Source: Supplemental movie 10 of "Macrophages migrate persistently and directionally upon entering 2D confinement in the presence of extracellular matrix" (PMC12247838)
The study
The authors let cultured mouse bone marrow-derived macrophages crawl from wells punched in an agarose gel into the confined space between gel and glass, with or without a fibronectin gradient on the glass. They test how confinement, the gradient and the Arp2/3 complex, which nucleates branched actin, affect migration.

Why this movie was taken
It is a close-up of one macrophage lacking the Arp2/3 subunit Arpc2 (Arpc2−/−, deletion induced with tamoxifen), moving under agarose on a fibronectin gradient (250 µg/mL at the source well). It was filmed to look at the protrusions such cells make. Single panel, transmitted-light DIC in greyscale, 40x objective, no fluorescent marker. Frames are 10 s apart, for about 10 min; many frames in the file are repeats. No clock is printed. Scale bar 20 µm. The direction of the gradient in the frame is not stated.

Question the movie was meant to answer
What kinds of protrusions does an Arpc2−/− macrophage make under agarose, where on the cell, and how do they change over time?

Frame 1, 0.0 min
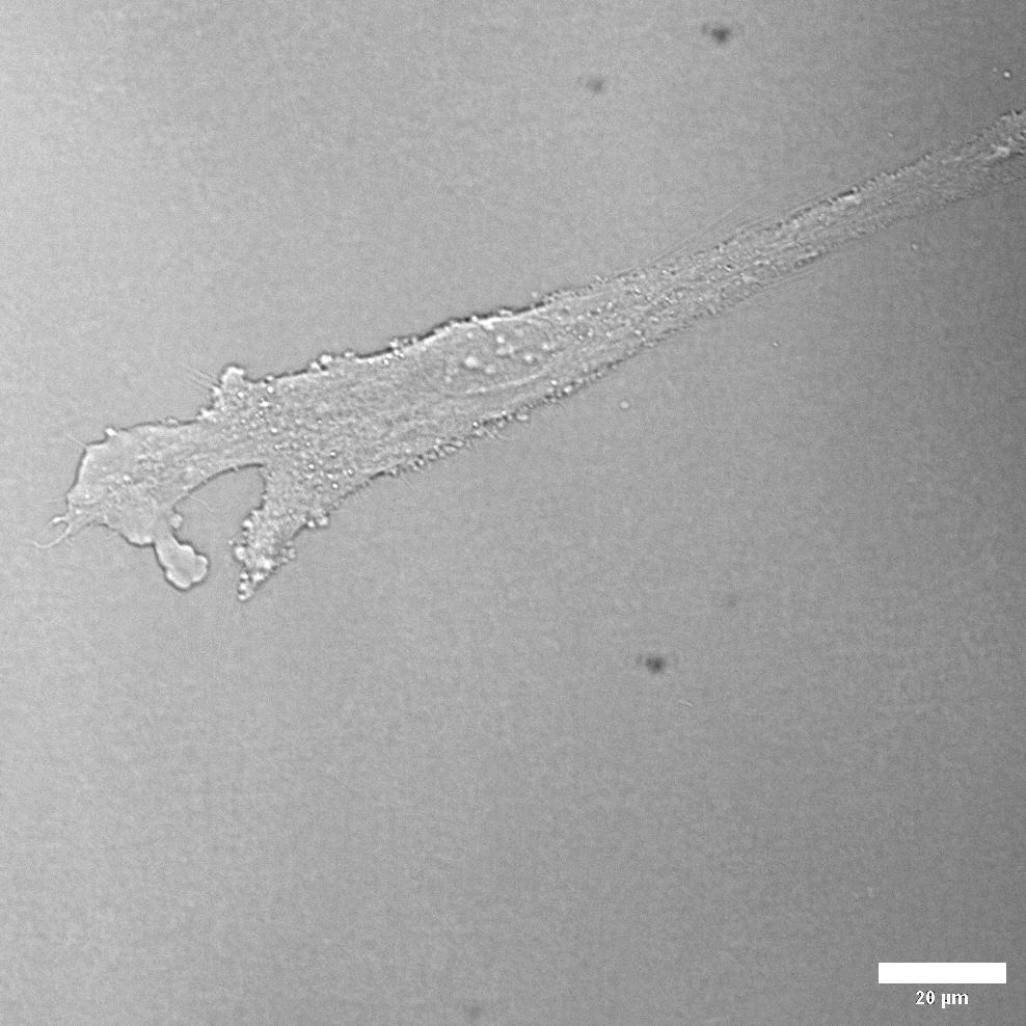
This bone marrow-derived macrophage is squeezed between agarose and fibronectin-coated glass. A macrophage normally advances by a broad lamellipodium, in which Arp2/3 nucleates branched actin that pushes the membrane forward, while integrins grip fibronectin and myosin II pulls up the rear. Without Arpc2 the complex should not work, leaving linear actin made by formins or Ena/VASP, which builds filopodia, and myosin-driven pressure, which can inflate blebs where membrane parts from cortex. The movie asks which of these the cell uses, and where.

The cell is now strongly elongated, over 150 µm long, with its nucleus in the wider part of the body and a long process running out of view. The opposite end is probably the front, though one still cannot prove direction. There it splits into two arms around a smooth concave edge, which suggests a contractile edge under tension. One arm ends in a thin, flattened sheet bearing fine, filopodium-like fibres and a smooth, necked lobe about 10 µm long that looks like a bleb. The other arm tapers and is studded with small round knobs, as are the cell's flanks; these could be small blebs or remnants of retracted protrusions. Only their dynamics can tell.

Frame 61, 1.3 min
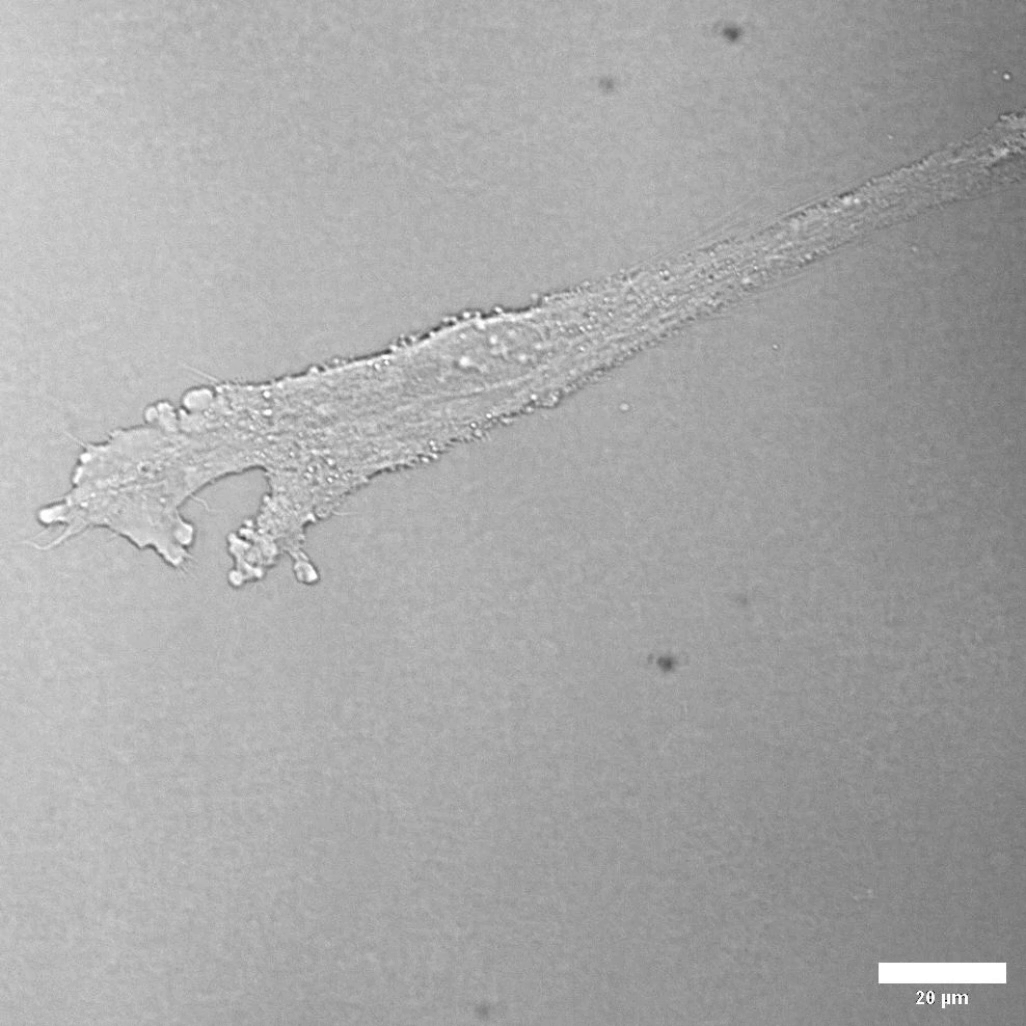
The macrophage is blebbing in turns around its front end, with no net advance of the thin sheet. The necked lobe lengthened slightly until about 0.4 min, then narrowed and shrank to a pointed stub with a small new lobe beside it. In other cells, blebs swell within seconds as pressure pushes membrane off the cortex, then shrink over about a minute as actin and myosin II rebuild beneath it, which fits this cycle.

As that lobe declined, rounded lobes about 4 µm wide appeared from 0.7 min on the opposite flank, where sheet meets body. By 1.3 min others stood at the tip, beside the filopodium-like fibres, and on a stalk from the knobby arm. The arm's knobs rearrange within tens of seconds, so many are probably blebs rather than remnants. The fibres and concave edge persist, so probably linear actin bundles and adhesions hold the front while weak cortex gives way locally.

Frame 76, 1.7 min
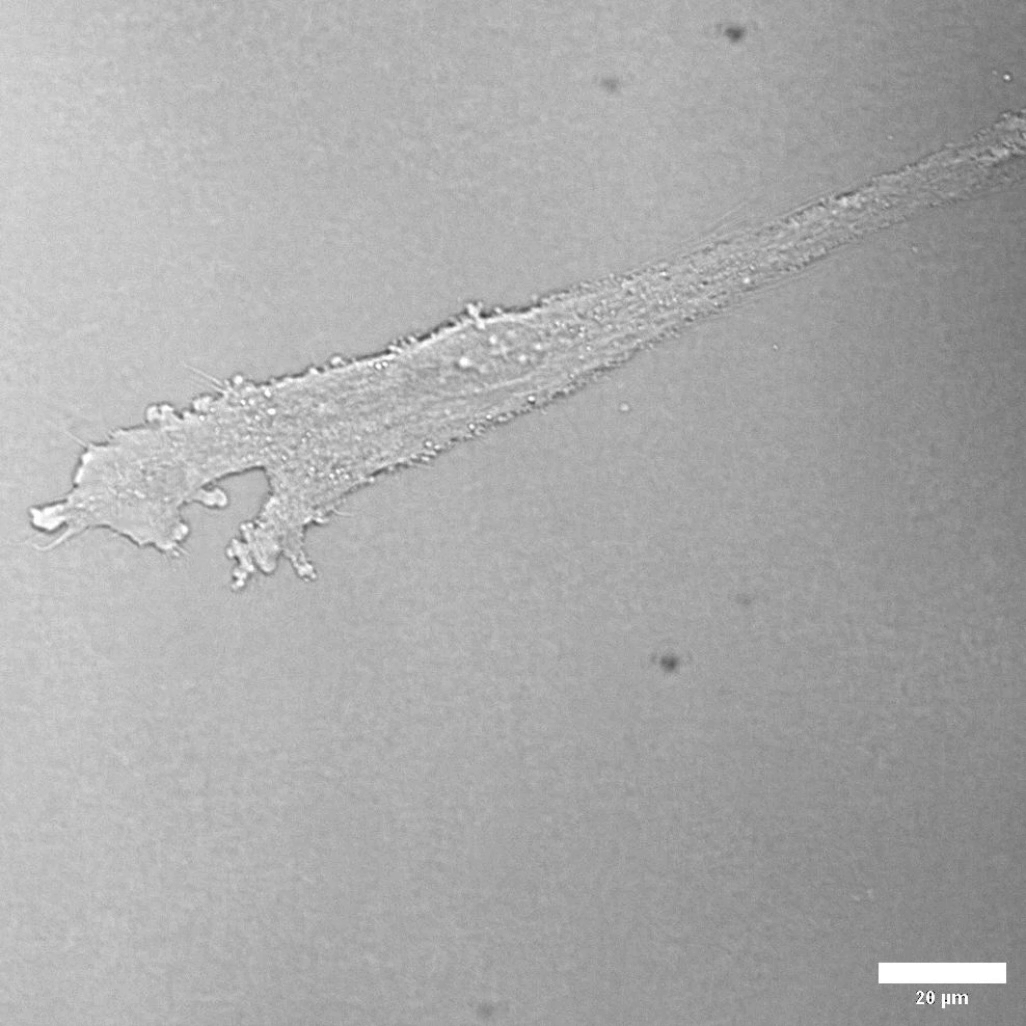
The macrophage keeps shifting its blebbing from site to site, retracting some lobes while pushing out others. The roughly 5 µm lobe on the sheet-body flank collapses to small knobs in about 20 s, and the bulb on the knobby arm's stalk shrinks to a lumpy stub, probably as actomyosin cortex reassembles beneath the membrane. Meanwhile the tip lobe widens and extends by 1-2 µm beside fibres that stay put, and a small cluster of knobs rises from the flank over the nuclear region, so blebbing is not confined to the front.

The clearest new bleb, about 6 µm long with a narrow neck, appears between 1.5 and 1.7 min at the sheet-side end of the concave edge, where a thin fibre had projected. Its speed fits pressure-driven swelling better than filopodial growth; perhaps membrane attachment is weak around the fibre's base. The rest of that edge holds its curve, and the sheet still does not advance.

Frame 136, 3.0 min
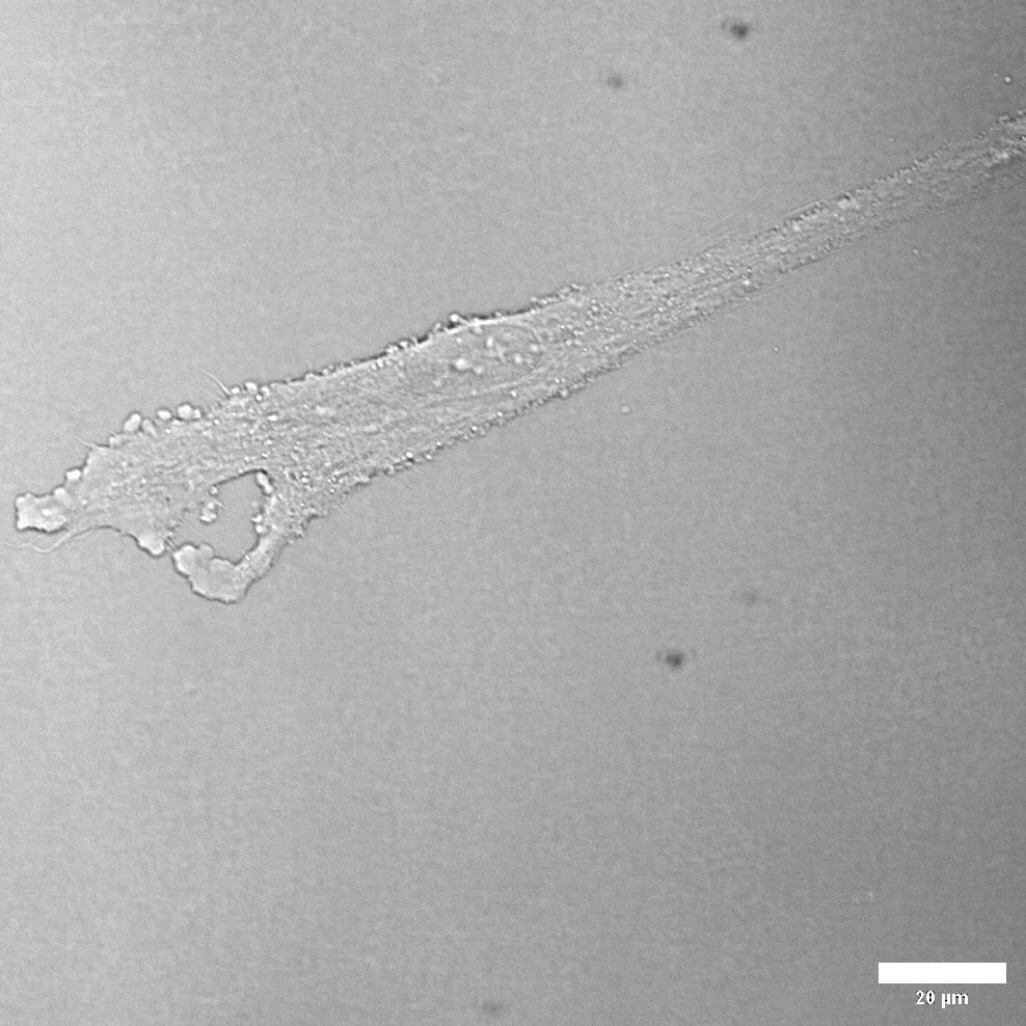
The macrophage now extends its knobby arm by adding one bleb to the next. Between 2.1 and 2.3 min the cluster of knobs at the arm's tip gives way to a single smooth lobe about 7 µm wide. Instead of collapsing, this lobe widens, and from about 2.7 min buds further lobes toward the sheet, so the gap between the two arms is almost closed by 3.0 min. The arm behind narrows to a stalk and its side branch is absorbed, so contraction there probably squeezes cytoplasm into the lobes. New cortex may hold each lobe while the next inflates, though adhesion is not visible here.

Other blebs still recycle: the one at the concave edge shrivels after about 2.2 min to small knobs, while a row of roughly 3 µm lobes appears along the opposite flank by 3.0 min. The sheet's tip lobe behaves differently. It pushes out a further 2-2.5 µm by 2.0 min, then stops and keeps its new position while it broadens and small blebs fill the corner behind it. The front has now moved about 7 µm since about 1.2 min, so a bleb-like lobe that persists can give real local advance in a short burst, still without a broad lamellipodium.

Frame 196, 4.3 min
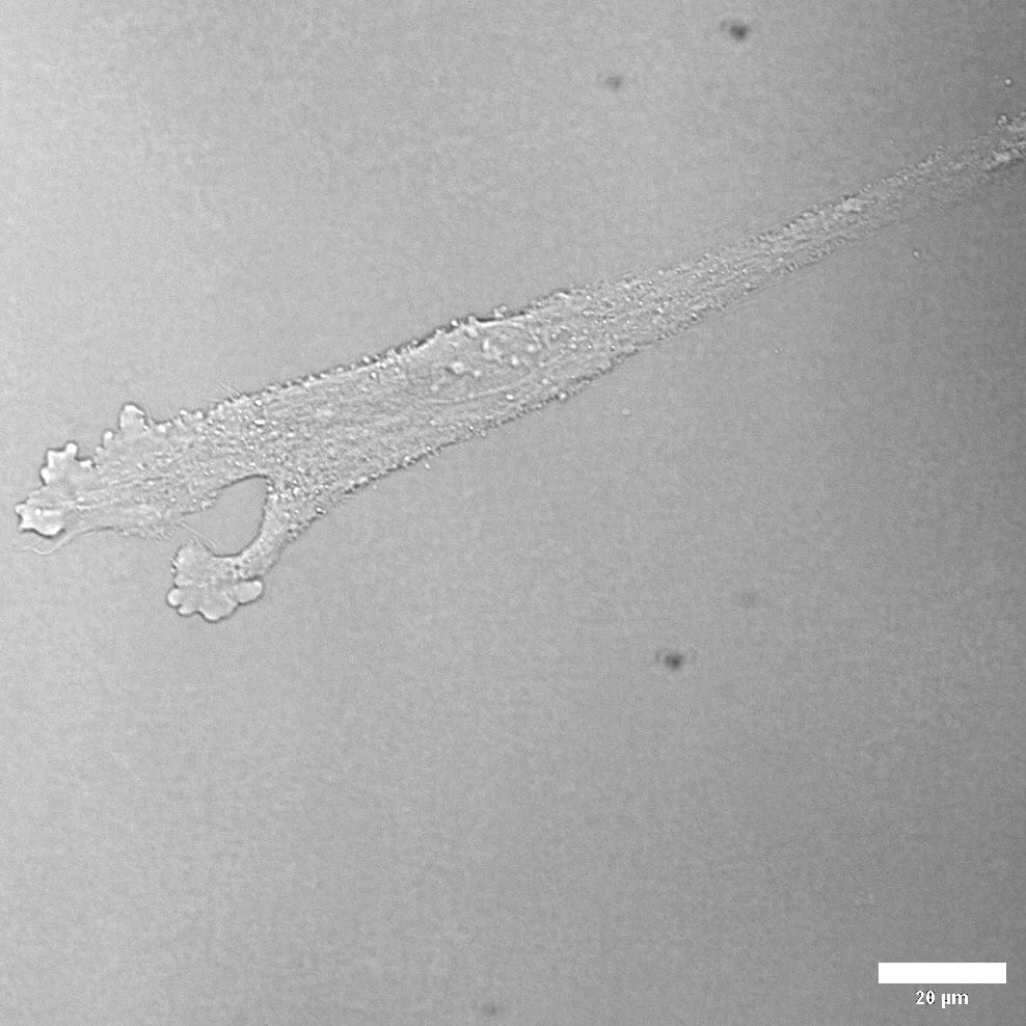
The macrophage is now building compound, scalloped protrusions by adding blebs on top of blebs, while smoothing the edge between its two arms. The arm's tip stops budding toward the sheet after about 3.4 min and expands the other way, gaining about 3 µm by 4.3 min as a roughly 15 µm wide rosette on a narrow stalk. On the outer flank, just behind the sheet's tip, a second cluster swells between 3.2 and 3.7 min to about 7 µm, then stays and becomes crenellated. Such persistence suggests that new cortex stabilises older lobes while the rim keeps yielding, though formin-built actin could also help spread them; DIC cannot separate these.

The sheet-side lobe facing the arm collapses, so the nearly closed gap reopens. Thin fibres there by 4.3 min are probably retraction fibres on residual adhesions. Knobs lining the gap also vanish, leaving a smooth, probably tensed arc. The sheet's tip has stalled, so its earlier gain has not become sustained advance.

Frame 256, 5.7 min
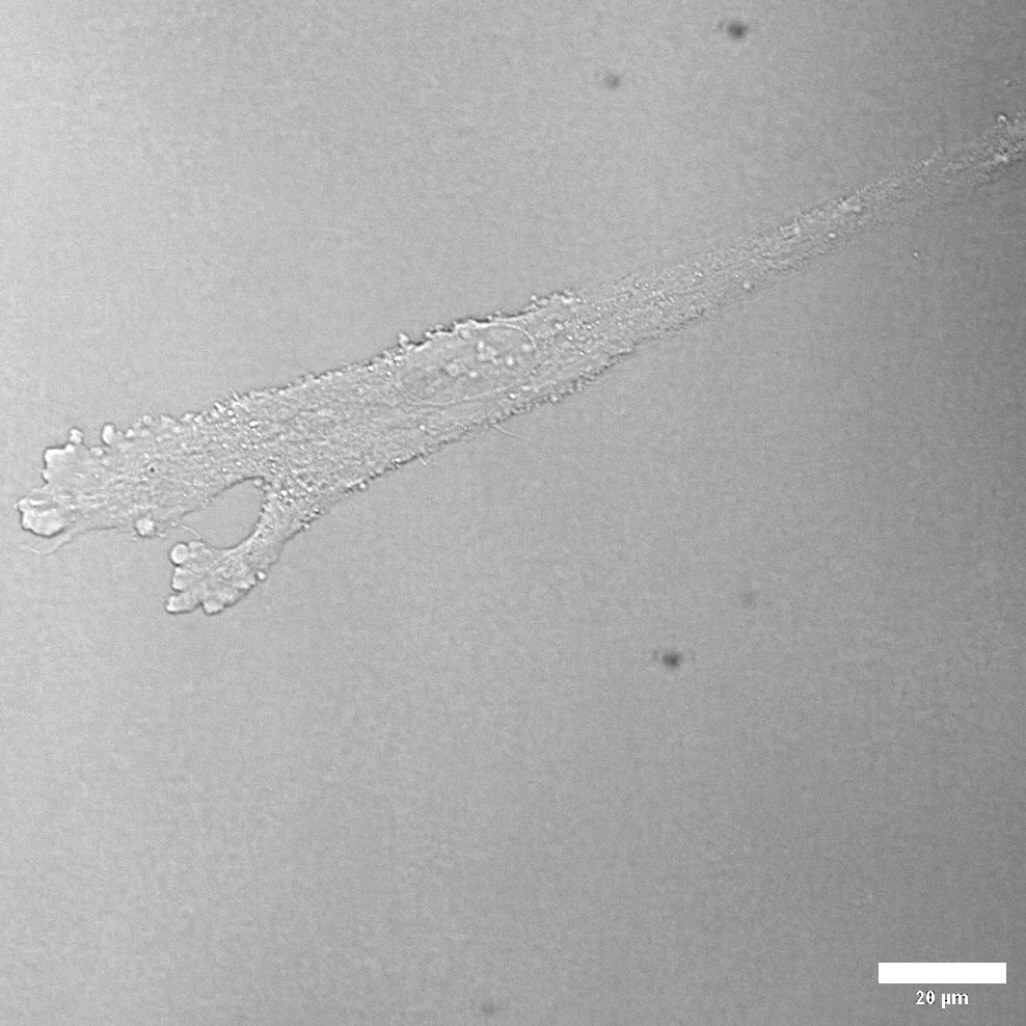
The macrophage keeps replacing blebs while the tips of its sheet and arm gain little or no ground, although the nuclear region creeps toward the front by roughly half a micrometre. The scalloped cluster just behind the sheet's tip stays as a flap, which fits partial stabilisation by new cortex. A single lobe farther back along the flank, about 4 µm wide at 4.3 min, shrinks by 4.8 min instead. A round bleb about 4 µm wide then swells still farther back, peaks at 5.0 min and is gone by 5.4 min, a fast cycle that again fits pressure followed by cortical recovery.

The persistent flap extends a narrow-necked finger between about 5.0 and 5.2 min. The finger still stands at 5.5 min and shortens to a small knob by 5.7 min, while the flap's leading edge bulges beside it and becomes broader and scalloped. The arm's rosette pushes its outer lobes out slightly by 5.0 min while its body-side lobe shrinks. Its stalk then broadens and its interior becomes more granular, suggesting that cytoplasm and new cortex are filling the former blebs. Small blebs now face each other across the mouth of the gap, so even the smoothed edge remains able to bleb.

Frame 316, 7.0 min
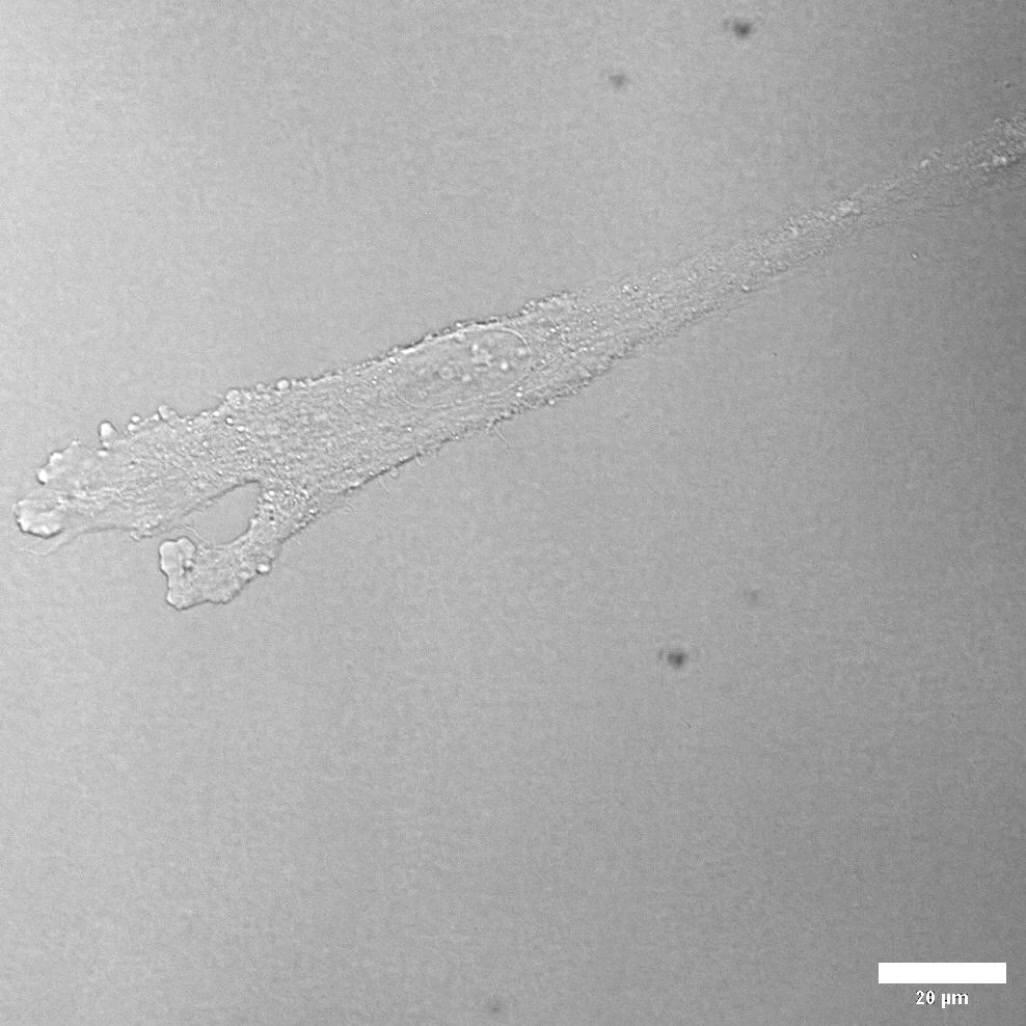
The macrophage is rebuilding the arm's tip by fusing neighbouring blebs, while its front gains almost nothing and the nuclear region edges forward by less than 1 µm. The bleb facing the sheet is joined by another by about 6.3 min, with a deep cleft between them. By 7.0 min they form one smooth, shallowly notched lobe about 5-6 µm wide. The rest of the rosette's scallops flatten as the arm gains only about 1 µm toward the sheet's tip, so the cell is filling clefts more than extending. Cytoplasm and new cortex probably take over the spent lobes, while the fresh one stays smooth.

Elsewhere the blebs still cycle. The one across the gap crumples from 5.9 min and leaves tiny knobs. On the outer flank, a roughly 3 µm bleb is up at 5.9 min and gone by 6.3 min, others replace it nearer the sheet's tip, and another appears farther back at 6.7 min. Over the nucleus the larger flank knobs subside and only small ones remain, so blebbing there weakens. The sheet's flap shrinks slightly while its tip lobe and fibres persist, probably on lasting adhesions.

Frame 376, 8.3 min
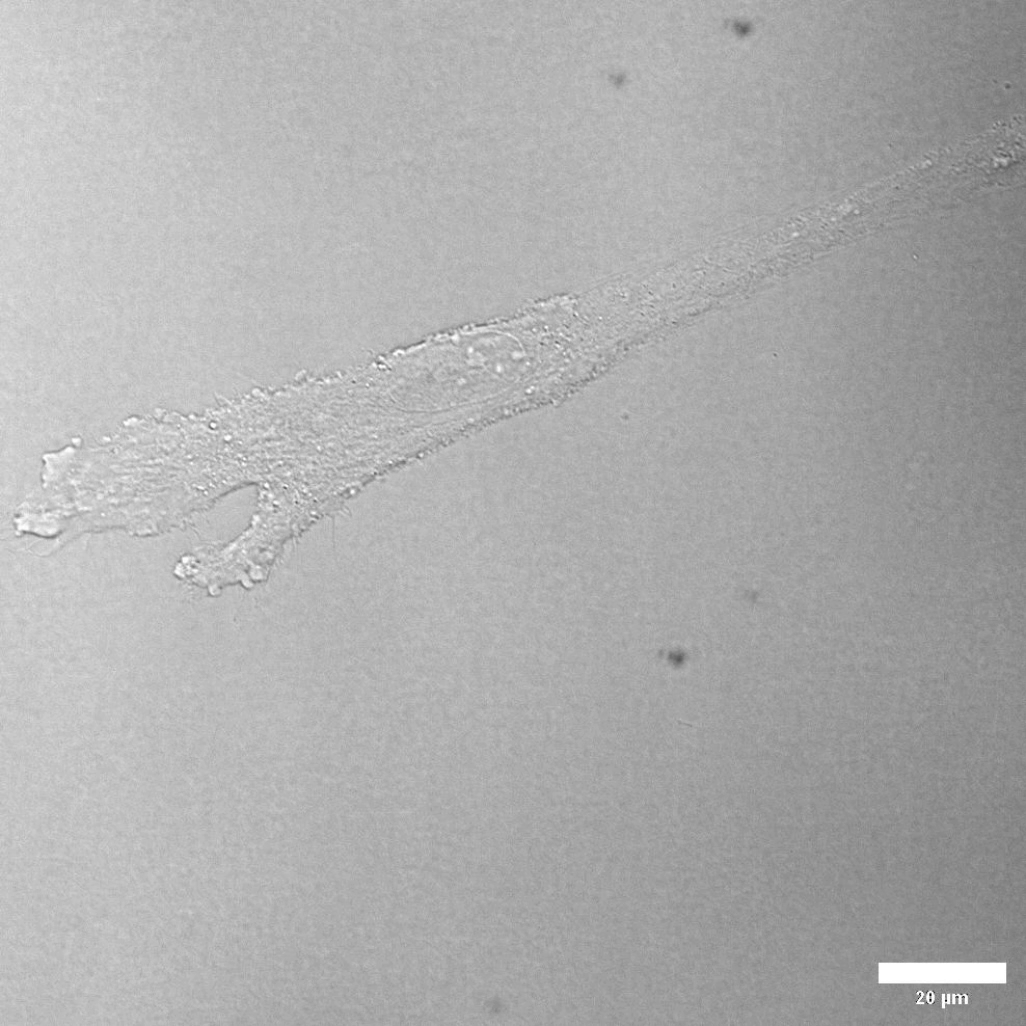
The macrophage now withdraws the arm it had been building, so its bleb-on-bleb growth, and the filling I described at 7.0 min, did not produce a lasting protrusion. The arm's broad outer end pulls back steadily from about 7.2 min, by 2-3 µm in all. Meanwhile the smooth lobe facing the sheet first widens and splits into scallops by about 7.2-7.4 min, perhaps because contraction of the arm squeezes cytoplasm into it. It then crumples from 7.7 min into a small granular stub by 8.3 min, and this end also withdraws, by about 3 µm after 7.8 min. Myosin-driven contraction combined with weak adhesion would explain this, and fine fibres exposed along the arm's outer side are probably retraction fibres still attached to fibronectin. New blebs about 2-3 µm wide swell there by about 8.0 min, so contraction may be raising pressure locally.

Along the sheet's outer flank, the previous blebs subside by about 7.7 min. A new bleb about 3 µm wide appears at 8.0 min and has largely collapsed by 8.3 min, leaving short fibres nearby. The sheet's flap becomes smoother-edged and more angular, but its tip does not advance.

